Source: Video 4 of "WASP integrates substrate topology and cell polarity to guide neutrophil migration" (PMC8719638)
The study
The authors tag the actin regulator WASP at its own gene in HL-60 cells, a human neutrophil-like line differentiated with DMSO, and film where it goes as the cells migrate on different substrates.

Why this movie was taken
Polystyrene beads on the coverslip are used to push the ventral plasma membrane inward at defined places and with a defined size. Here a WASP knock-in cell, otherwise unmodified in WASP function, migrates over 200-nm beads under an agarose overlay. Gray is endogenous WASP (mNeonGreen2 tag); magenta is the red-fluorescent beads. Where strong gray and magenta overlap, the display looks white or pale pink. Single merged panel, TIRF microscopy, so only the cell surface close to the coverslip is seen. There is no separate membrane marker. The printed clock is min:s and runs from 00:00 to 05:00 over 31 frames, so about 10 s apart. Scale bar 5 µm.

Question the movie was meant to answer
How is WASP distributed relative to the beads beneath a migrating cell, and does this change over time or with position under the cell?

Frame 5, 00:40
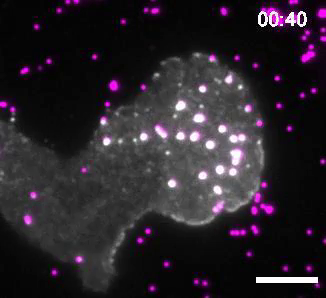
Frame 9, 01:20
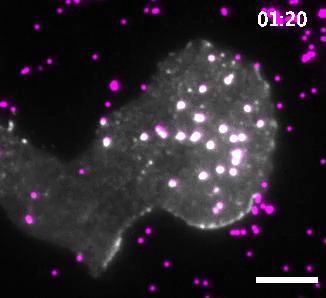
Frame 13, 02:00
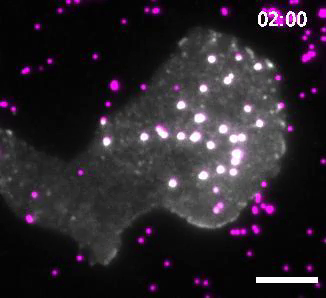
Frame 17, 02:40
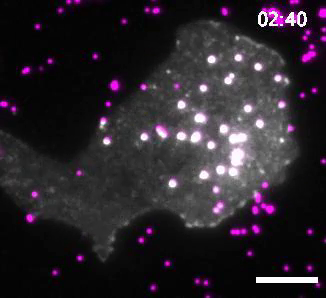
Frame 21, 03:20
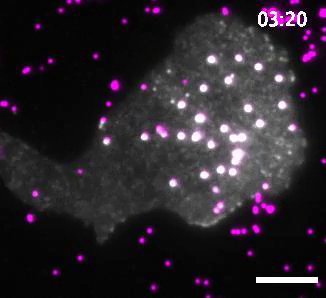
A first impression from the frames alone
Beads covered by the front's flank for over four minutes never keep strong WASP. Seen: once the cleft closes, this pair lies inside the lobe, no farther back than many strongly labelled beads, yet stays only partly labelled, and its neighbour loses WASP and does not regain it. This is an exception to the rule that coverage by the front loads WASP. Inference: closing the edge around the beads from two sides may trap them between membrane and glass or seal the dent, leaving no open curved membrane. Alternatively this flank, which barely protrudes, lacks activator, so local protrusive activity would matter more than distance from the front.

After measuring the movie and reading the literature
Three flank beads hold little WASP
In one crawling neutrophil-like cell, 11 of 16 newly covered beads quickly gathered and kept a lot of the actin regulator WASP, but two touching beads on one side stayed at about half the usual level and a third beside them gradually lost it; the weak beads lay where the cell edge slowed or withdrew, though the cause is untested.

In this one cell, beads reached by the front usually gather WASP within tens of seconds and keep it. Three beads on the lower side of the front lobe do not, as the first reader said.

The observation holds. Read from the green channel, where beads outside the cell are nearly black, the pair has about half the WASP of the median covered bead, at every sampling radius tried (0.36-0.74). The neighbour starts bright, fades unevenly and ends at about a quarter to a third. Of 16 beads newly covered in the movie, 11 load and hold; the pair and three other flank or slow-edge beads do not. The published WASP-only panel shows the same dim beads. The pair is intermediate rather than empty, and other beads are lower by the end.

The cause is untested: the movie has no membrane marker and no Cdc42 reporter. Several tests went against the simplest story. The three beads' WASP does not follow edge velocity beyond what slow drift would give (P 0.15), local advance does not rank all covered beads frame by frame, front-rear position explains nothing at frames 9-17, and the flank's edge has more WASP than the right front, not less.

Sealing by a closing cleft is unlikely. Bead b14 sits in a notch and then loads fully, notch beads in Video 5 load, and WASP rises as membrane closes around beads, although the latter two involve larger beads.

Lost front signal fits best, at about even odds. All 5 weak beads lay where later local gain of cell area was small or negative, all 11 loaded ones where it was larger (rho 0.80, and 0.74 without the pair). But within either group there is no clear trend, and beads in one cell are not independent. A shallower dent over two touching beads remains possible, though other close beads load well and the third weak bead is single.

The paper already shows that curved membrane needs a front signal to hold WASP and that the signal is lost and regained with polarity. Its averages run front to rear only, and the legend speaks of all beads, so these exceptions are visible in its Fig. 2C but not discussed in what I read. Spontaneous puncta span much of the front's width in Fig. 5D, which cautions against a general flank rule. This is a small new case of the paper's own rule, with a hint, from one cell, that the permissive zone also varies from side to side.

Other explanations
1. Cleft closure seals or traps the beads, about 10%. For: the pair was covered this way, and beads more surrounded by cell before coverage had less WASP (rho -0.53, n 16), but that measure is driven by how the pair was dated and is not a clean cleft measure. Against: b14 sits in a notch and loads fully (1 clear case in this movie); Fig. 2B (1 example) and notch beads in Video 5 load; WASP rose in most of 9 invaginations on closing (Fig. 3D). Those are 500-nm beads, so transfer to 200 nm is inferred.
2. Different membrane wrapping, such as a wider, less curved dent over two touching beads, about 25%. For: WASP is curvature-sensitive. Against: close neighbours b35/b36 and b39/b40 are strongly loaded; the third bead is single and lost WASP. Cannot be excluded without a membrane marker.
3. Bead-to-bead scatter, about 13%. For: Fig. 4C shows wide scatter at every position, and Fig. 6E finds 6.3% of wild-type front beads without Arp3 puncta. Against: the weak beads are adjacent.
4. Display, bleaching, drift or tint, under 2%: single-channel reading, Fig. 2C and stable neighbours (b43, b41) speak against it.

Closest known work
PMC8719638 (source, opened) is the nearest: bead WASP requires curvature plus a front signal, is lost toward the rear and returns on turning. What is left as new: three low beads on a flank of the front lobe in one cell, and a two-group link to local edge advance. PMC10499897 (opened, passages): in HL-60-derived cells Snx33 at inward curvature inhibits actin and shifts WAVE2 at obstacles; related, but not bead WASP. PMC12864879 (opened, passages): reconstituted curvature-driven Cdc42-FBP17-N-WASP clustering; no migrating flank. PMC10553818 (abstract opening only, not opened): local negative feedback on Rac at the HL-60 front.

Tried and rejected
Tint from brighter beads: magenta matched. Bleed-through or compression: near-zero green outside the cell. Lower diffuse WASP: matched to loaded beads. Distance to nearest edge: b9 and b11 (20 and 17 px) are as close and full. Front-rear position as the whole explanation: rho about 0 at frames 9-17. Edge-velocity time course: not significant with a circular-shift null; the nominal P of 0.003 in a check should be ignored. Frame-by-frame local advance across all covered beads: mixed. Weak cortical WASP at the flank: opposite result with beads masked. Cleft closure: see rivals.

